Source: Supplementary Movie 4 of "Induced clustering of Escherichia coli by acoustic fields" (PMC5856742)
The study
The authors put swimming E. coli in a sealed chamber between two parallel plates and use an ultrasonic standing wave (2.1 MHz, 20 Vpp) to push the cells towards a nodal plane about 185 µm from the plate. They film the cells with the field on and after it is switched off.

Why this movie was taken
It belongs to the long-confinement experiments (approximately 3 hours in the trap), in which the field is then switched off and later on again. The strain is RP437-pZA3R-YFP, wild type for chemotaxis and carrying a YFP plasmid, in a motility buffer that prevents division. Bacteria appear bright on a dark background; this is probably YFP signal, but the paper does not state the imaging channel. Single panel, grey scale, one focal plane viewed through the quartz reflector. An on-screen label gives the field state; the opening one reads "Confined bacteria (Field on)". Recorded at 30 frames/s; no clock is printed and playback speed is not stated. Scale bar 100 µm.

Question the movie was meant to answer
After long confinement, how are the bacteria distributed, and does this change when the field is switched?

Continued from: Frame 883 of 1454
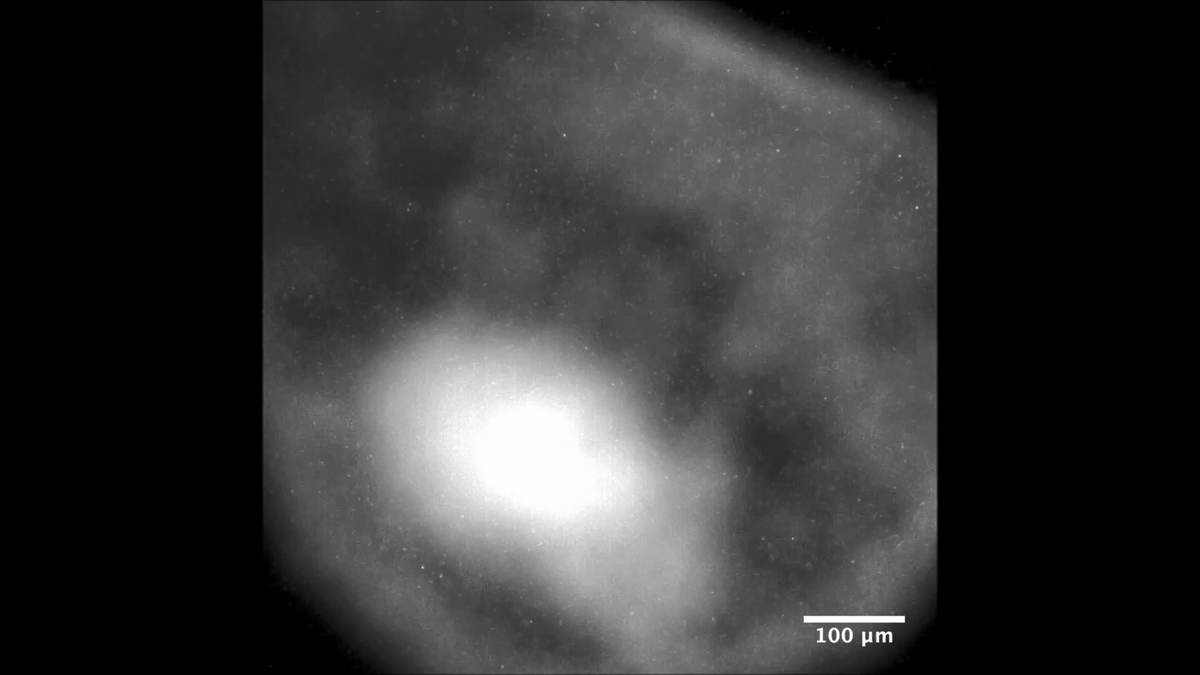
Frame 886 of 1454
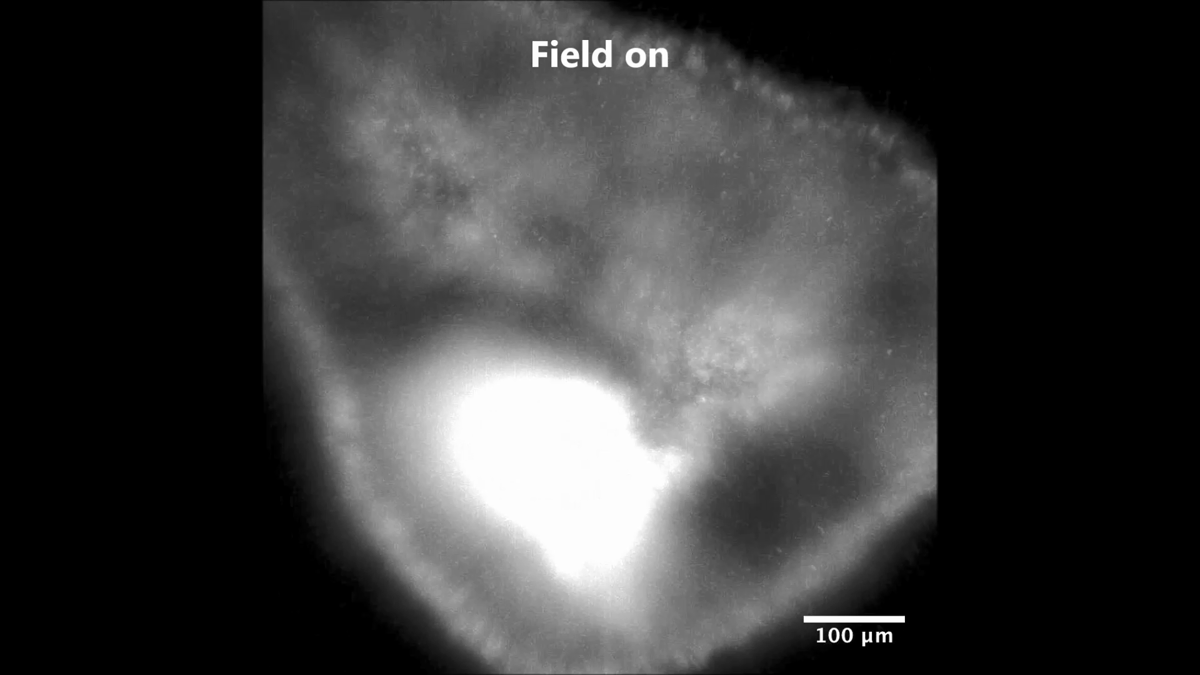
With the field back on, the released layer is probably being lifted and regathered into the nodal plane, piece by piece. The population is completely rearranged within three frames, about 0.1 s if real time. Shifts of tens of micrometres would need cells to move at several hundred µm/s, and the edge, aggregate and lawn no longer match, so this is almost certainly a cut in the recording, and how long the field was off is unknown.

On this side of the cut, two lawn patches and part of the core's flank show grainy texture where there was haze, while most of the aggregate is still blurred. These cells are probably nearest the focal plane, suggesting that the layer returns buckled rather than flat. The layer's outline now lies roughly 25–60 µm further in, and its edge looks beaded, as though cells are bunched there. The saturated core covers nearly three times its former area, but focus or exposure could contribute.

The aggregate survived release in roughly the same place, so most of its cells did not disperse. Whether the field or earlier inflow made the layer smaller cannot be told.

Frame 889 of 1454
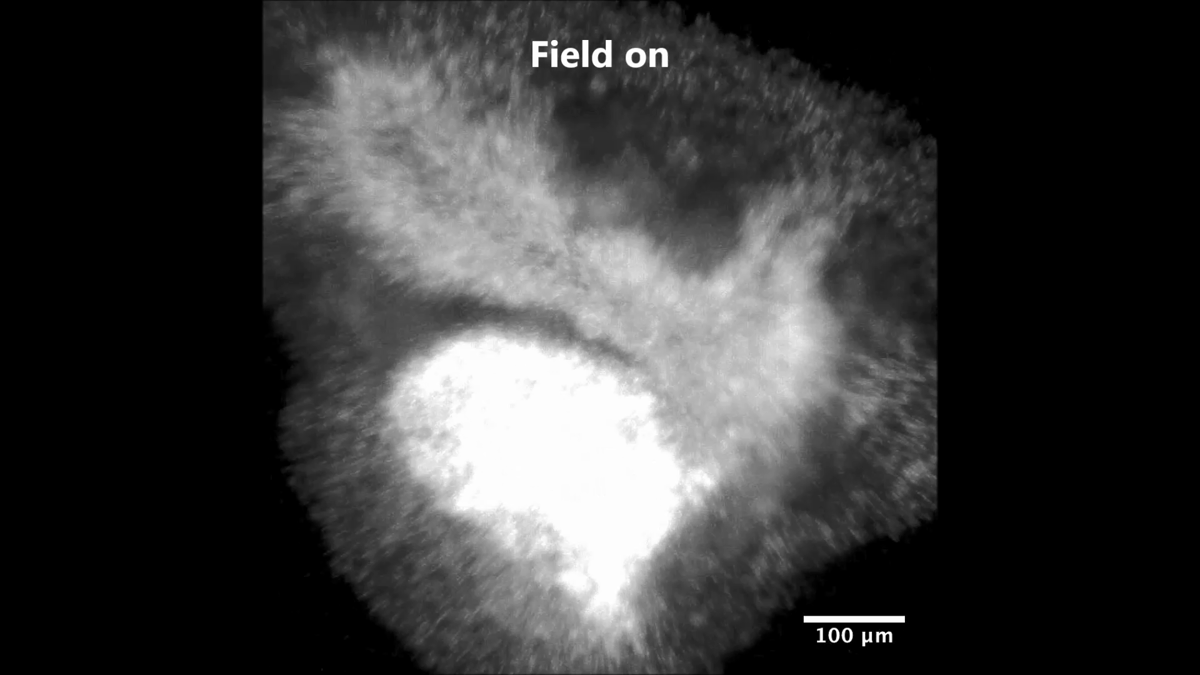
The field is probably now driving the released cells back into the nodal plane, and their motion is passive and outward. Within three frames, about 0.1 s if real time, the aggregate's blurred margin turns lumpy and sharp, and the haze beyond it resolves into a dense, branched band separated from it by a narrow, cell-poor arc.

The layer's outline advances roughly 20–50 µm around much of its visible margin, and many peripheral cells or small clumps appear as streaks pointing towards and away from the aggregate. If the streaks are motion blur, the cells are moving at hundreds of µm/s, over ten times typical swimming speed. Radiation force probably lifts and flattens the bowed layer, pushing fluid and cells sideways; crowded cells and clumps can move faster together than single cells. Another cut or speeded playback could exaggerate the pace.

The smaller outline in my last note therefore probably came from inflow before reactivation, and regathering had hardly begun. The aggregate's persistence still fits cohesion, but does not prove adhesion.

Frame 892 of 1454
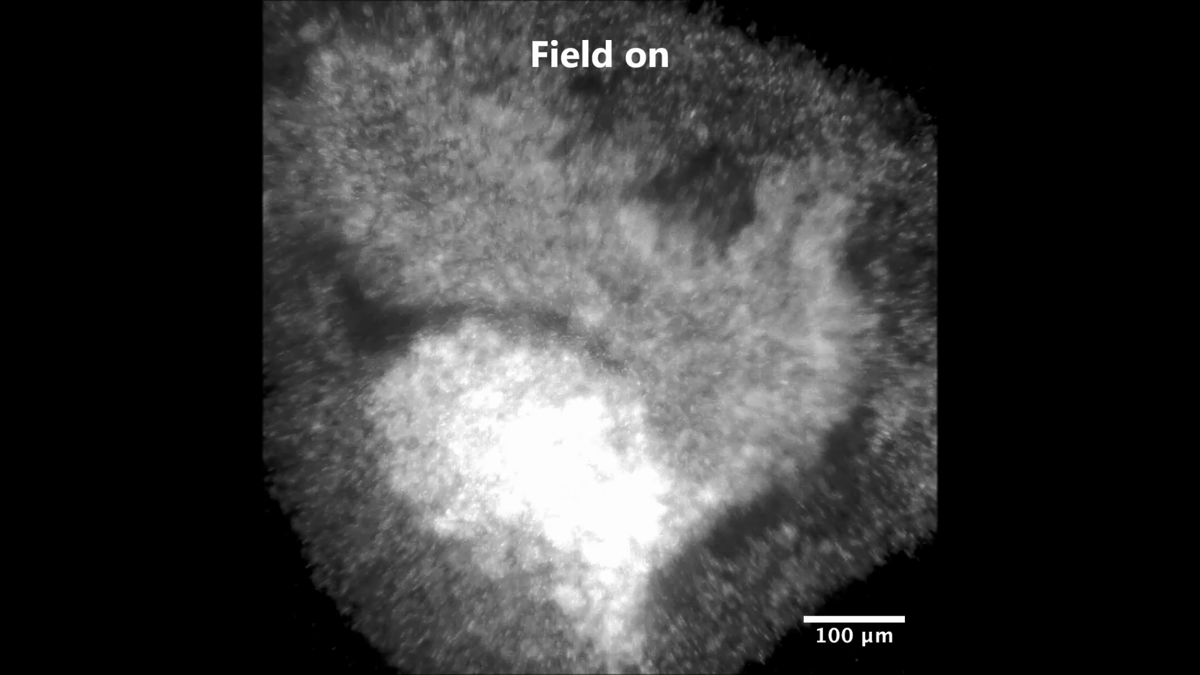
The returning layer is still being flattened into the nodal plane, and its piled-up middle is now thinning as it spreads. Within three frames, about 0.1 s if real time, the aggregate's saturated core shrinks to roughly half its area, while its dimmer, lumpy flanks reach about 20 µm further out. The branched band also dims, turns grainy and fills part of the cell-poor space beyond it. A general exposure drop is unlikely, because the peripheral cells stay about as bright. Probably fewer cells now overlap along the line of sight as radiation force gathers them from different depths into one plane.

The layer's outline and the band's outer edge advance another 20–35 µm in places, still far too fast for swimming. Many peripheral streaks shorten towards specks, so the outward flow is probably weakening, though some stay radial.

A cell-poor lane opens beside the aggregate, so spreading is uneven. The aggregate's loosening argues against a rigid, tightly adherent mass, but weaker cohesion remains possible.

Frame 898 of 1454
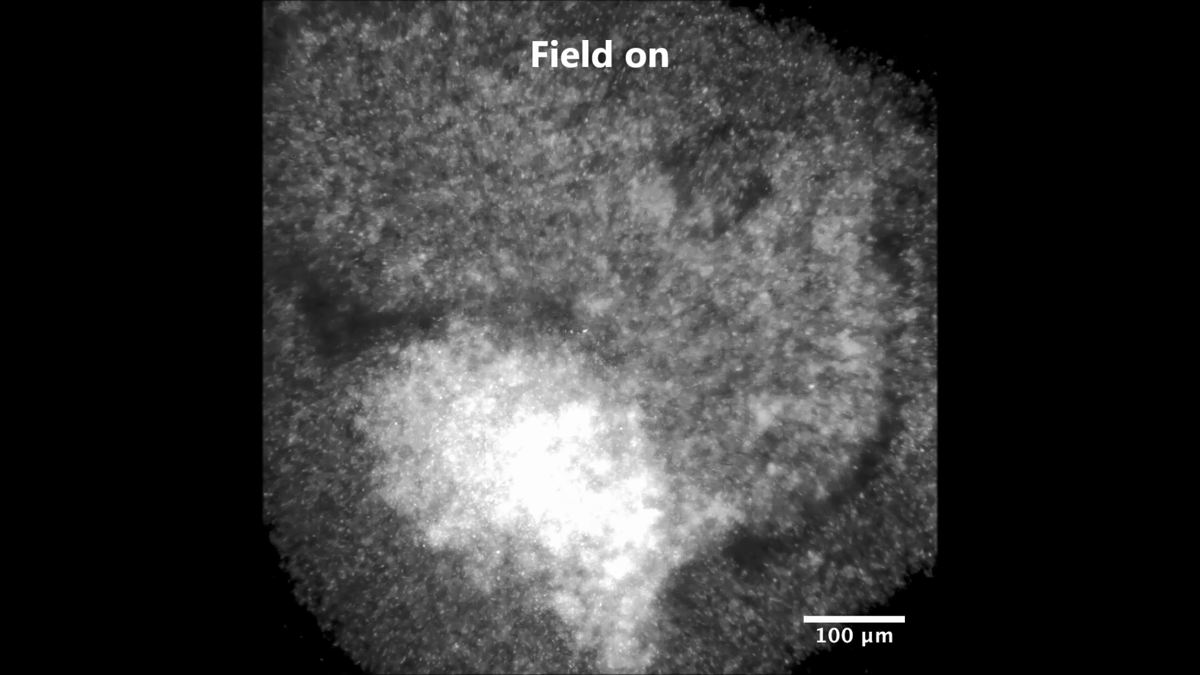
The field has now brought most of the layer back into the nodal plane, and the spreading is slowing as cells settle there. Over six frames, about 0.2 s if real time, the lawn resolves from smooth haze into separate specks almost throughout, and most peripheral streaks shrink to near points. The layer's outline gains only about 20–30 µm more, roughly half the earlier pace. This fits radiation force weakening as cells near the node, so less fluid is pushed sideways.

Lawn patches are carried away from the aggregate by 20–30 µm while keeping recognisable shapes, so neighbouring cells are moving passively with the flow. The gap in the far lawn partly fills, and the lane beside the aggregate narrows and shifts outward. Short streaks persist there, where flow probably continues.

The aggregate's saturated core shrinks to nearly half its area again as its piled-up cells flatten, but its body and tail remain in place. The field is therefore largely restoring a pre-existing uneven layer; cohesion remains possible, and swimming cannot be judged during this flow.

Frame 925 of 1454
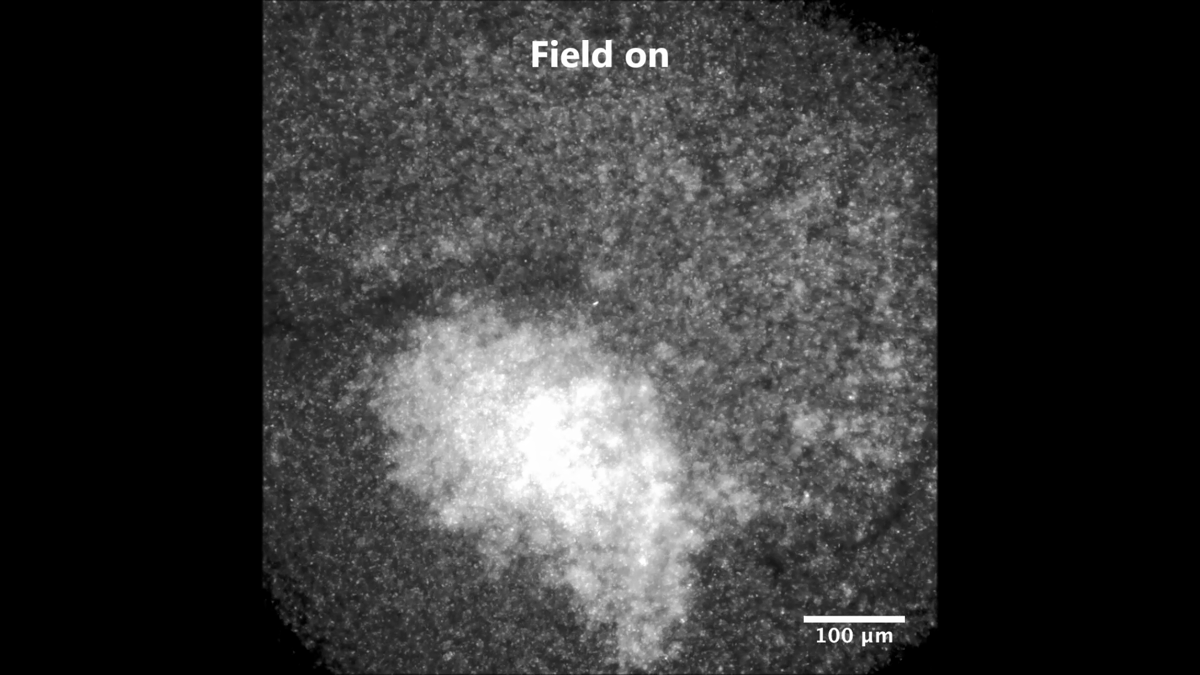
The field has now returned nearly the whole layer to the nodal plane, and the last outward flow is dying away. Over about 0.9 s, if real time, the layer's edge gains another 30–50 µm, against 20–30 µm in the preceding 0.2 s. Peripheral cells are now points rather than streaks, and the cell-poor lanes narrow and fade as neighbouring cells are carried into them.

The aggregate shifts about 25 µm away from its nearby margin, reversing its drift during release, while the lawn between them thins. Its lumps and tail travel together, so its cells move as a cohesive or jammed group. Lateral radiation force, which acts more strongly on dense clumps than on single cells, may be drawing it back, though uneven flow could do the same.

Its saturated core shrinks to less than half its area, consistent with flattening, although the lawn dims slightly too. A bright speck beside the aggregate keeps pace with nearby patches, and the lawn pattern is carried 10 µm or more in 0.6 s, so transport here is mainly passive.

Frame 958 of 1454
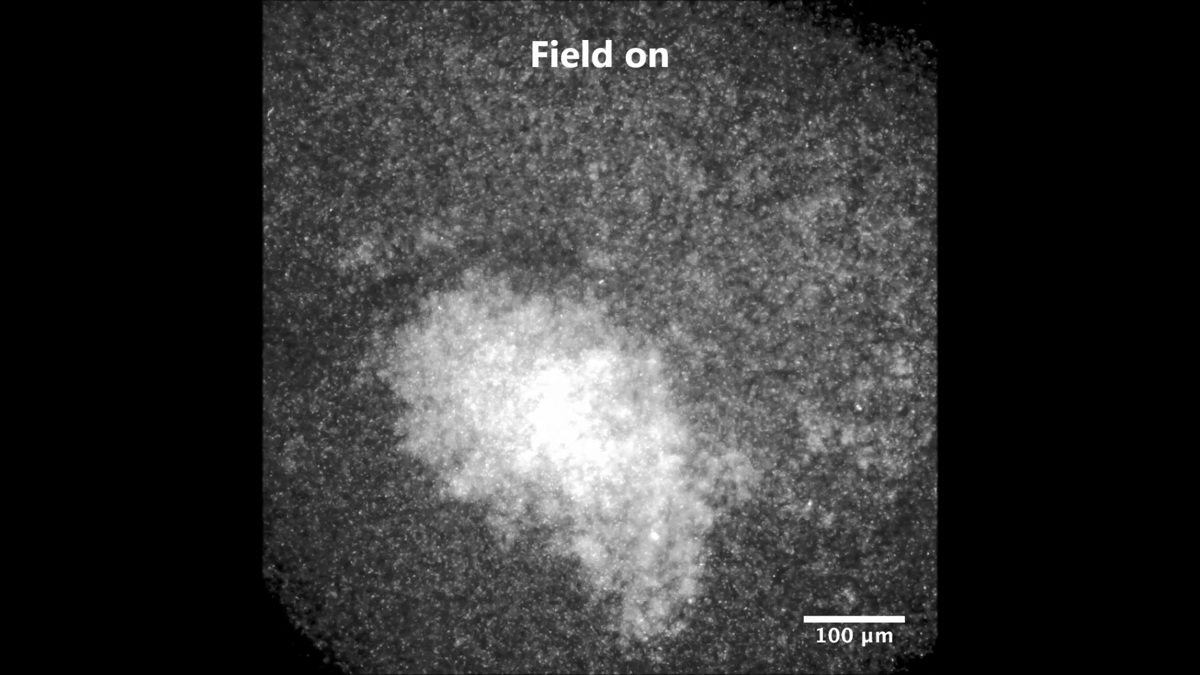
Spreading has nearly finished, but the aggregate is still being carried back across the nodal plane. Over about 1.1 s, if real time, the layer's visible edge gains no clear ground, while the aggregate moves another 20–30 µm away from its nearby margin, at nearly the pace of the last interval with only slight slowing. Its lobes and the compact tail clump travel together, so its cells still move as a group. Persistence after the outward flow has stalled favours lateral radiation force over leftover uneven spreading, though acoustic streaming remains possible.

Around the aggregate, the lawn appears to circulate. The bright speck ahead of it advances at a similar rate, a patch beyond one flank shifts about 20 µm sideways, and a speck beyond the other moves roughly 10 µm the opposite way. The moving mass is probably pushing fluid ahead and drawing a return flow along its flank, where a cell-poor lane fills. This orderly transport is passive, and it still hides swimming.

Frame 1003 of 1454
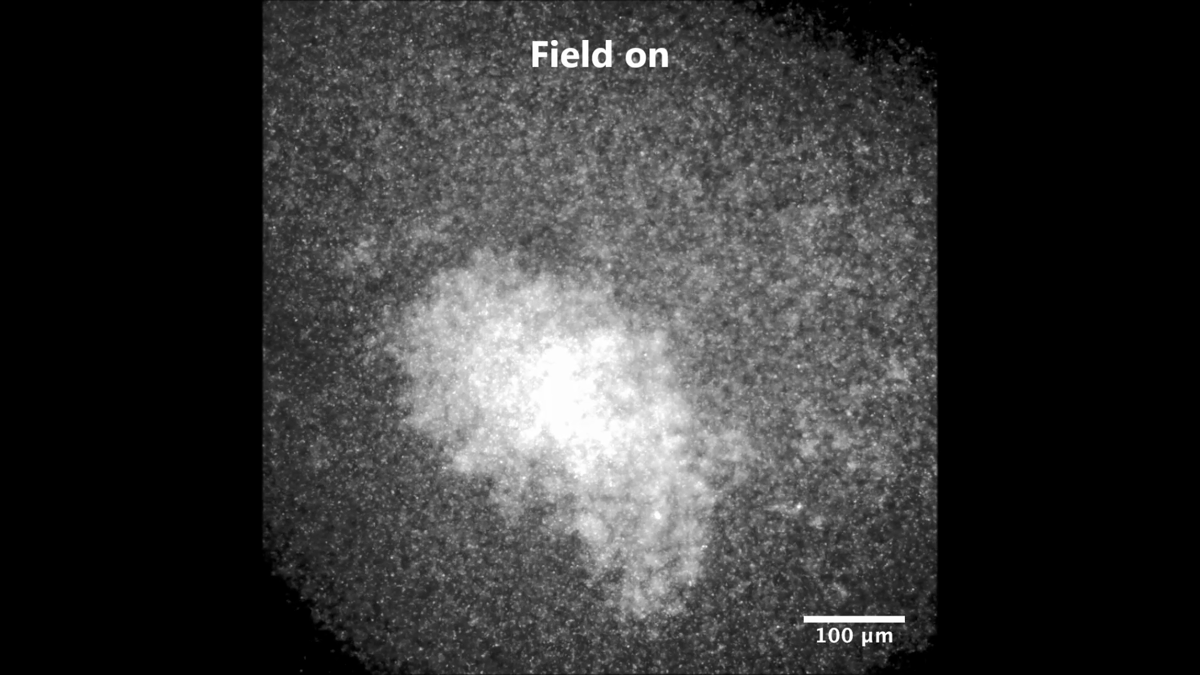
With spreading over, the trapped layer starts to contract within the nodal plane while the aggregate keeps moving back. Over about 1.5 s, if real time, the layer's edge retreats by roughly 15–25 µm on two opposite sides, so this is inward gathering rather than drift of the whole layer. The rim cells stay resolved, unlike in the field-off retreat, so sinking is not the cause. Lateral radiation force is the likely driver, though acoustic streaming could also carry small cells inward. Chemotactic drift is typically too slow for such a coherent advance.

The aggregate travels about 25 µm further from its nearby margin, slowing by about a third during the interval, with its lobes and bright tail clump moving together. It is probably nearing its lateral resting place. The cell-poor lane ahead of it closes further, and small lawn patches on the tail side shift 10–15 µm towards it. This convergence strengthens the case for lateral trapping over leftover spreading. Once the shared motion is discounted, neighbouring cells keep about half of their fine pattern over 0.6 s, far more than swimmers would, so most are being carried rather than swimming.

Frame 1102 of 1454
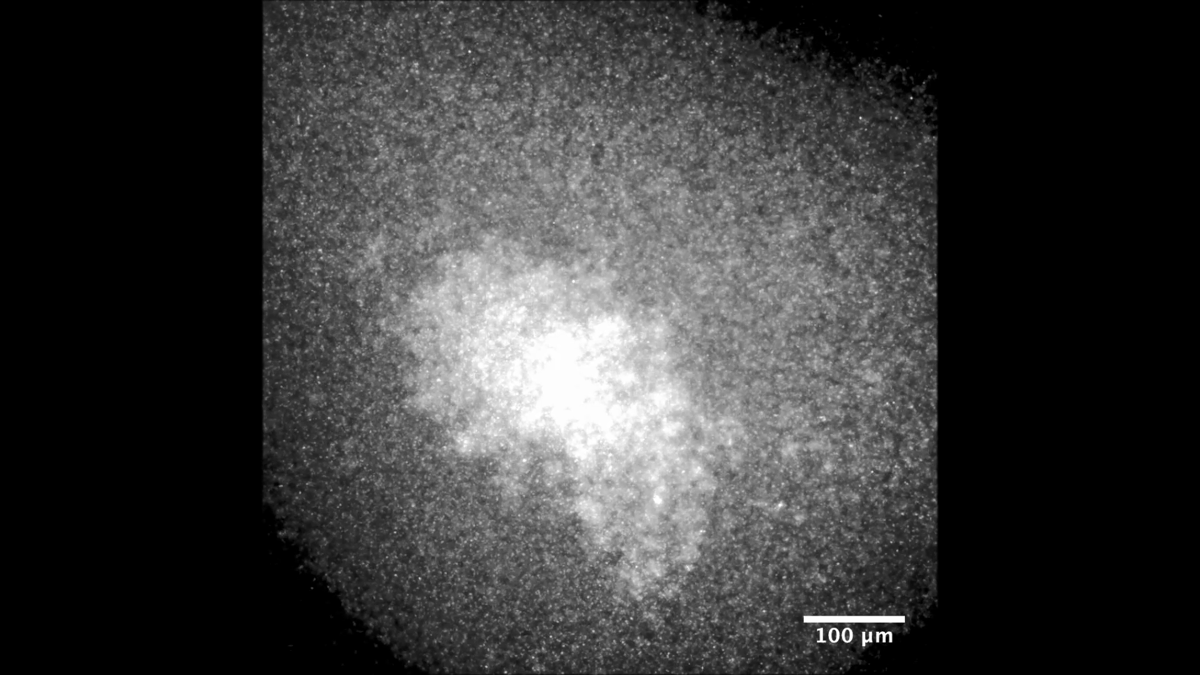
The trapped layer keeps contracting, and the aggregate is settling near its lateral resting place. Over about 3.3 s, if real time, the aggregate and its tail clump travel only 15–20 µm together, roughly two-thirds of that in the first half. The layer's edge still retreats by about 20–30 µm on opposite sides, and a bright speck beside the tail moves steadily about 17 µm towards the aggregate. Convergence continues as the mass slows, which fits lateral radiation force collecting cells around it, though streaming remains possible.

Meanwhile the lawn grows finer and more even: its small patches fade, and the cell-poor lane ahead of the aggregate fills. Compaction should brighten the lawn, but would not by itself erase patches. Apart from the shared drift, cells jostle by only about 1–2 µm in 0.6 s, enough to blur the smallest patches but far short of swimming; uneven bulk flow probably does most of the mixing, while the aggregate keeps its lobes and tail. The saturated core widens slightly, so brighter exposure could contribute. The "Field on" label has now gone, so the field state is no longer stated; contraction was under way while it was displayed.

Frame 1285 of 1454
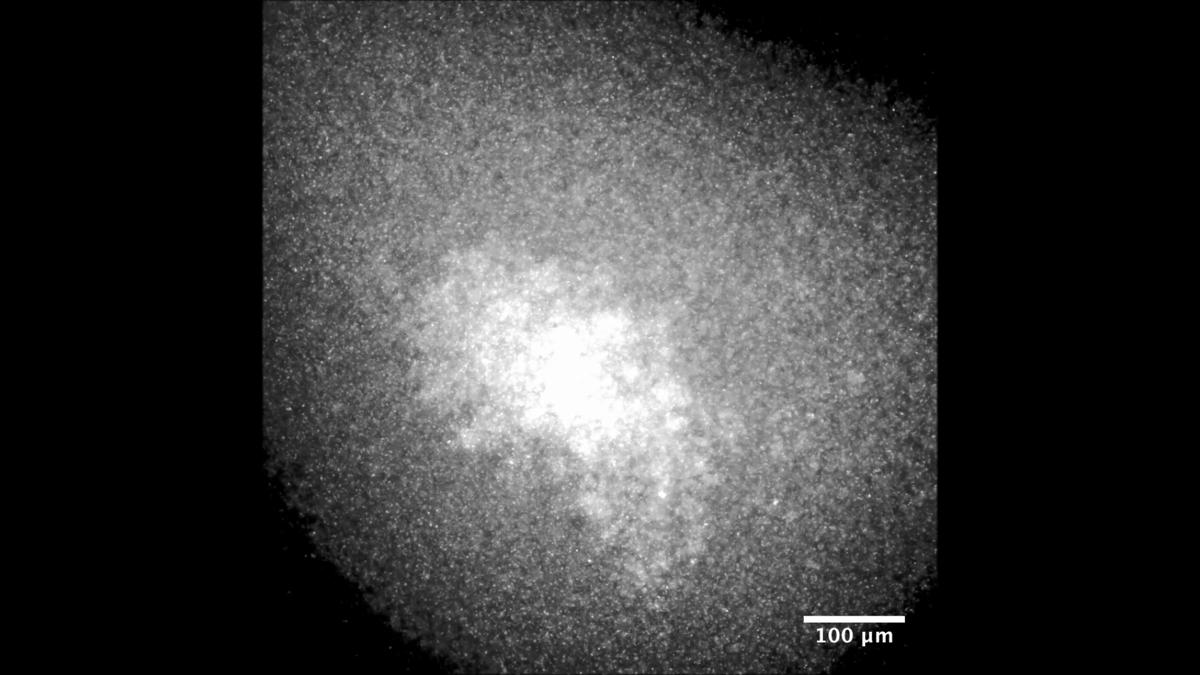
The trapped layer is approaching a steady arrangement, with bulk inflow fading and loose cells mixing only locally. No field label is shown, but after about 6.1 s, if real time, cells remain resolved across the lawn, whereas release blurred many within 3 s, so the field is probably still on.

The layer's edge retreats about 15–30 µm on opposite sides, at roughly half the previous pace or less. The tail clump moves only about 5–9 µm, and the bright speck beside it moves under 10 µm towards the aggregate. Weak lateral gathering probably continues, though streaming could also contribute at such speeds.

The lawn loses most of its remaining patches and brightens smoothly towards the aggregate, while the tail fades into it and its tip draws in about 10–15 µm. Its cells still jostle by only 1–2 µm in 0.6 s on top of a drift of 1–4 µm/s. This slow random motion and leftover flow are probably enough to even out small patches over several seconds, without swimming. The dense core and main lobes persist, so loosely packed cells mix more readily than those in the core.

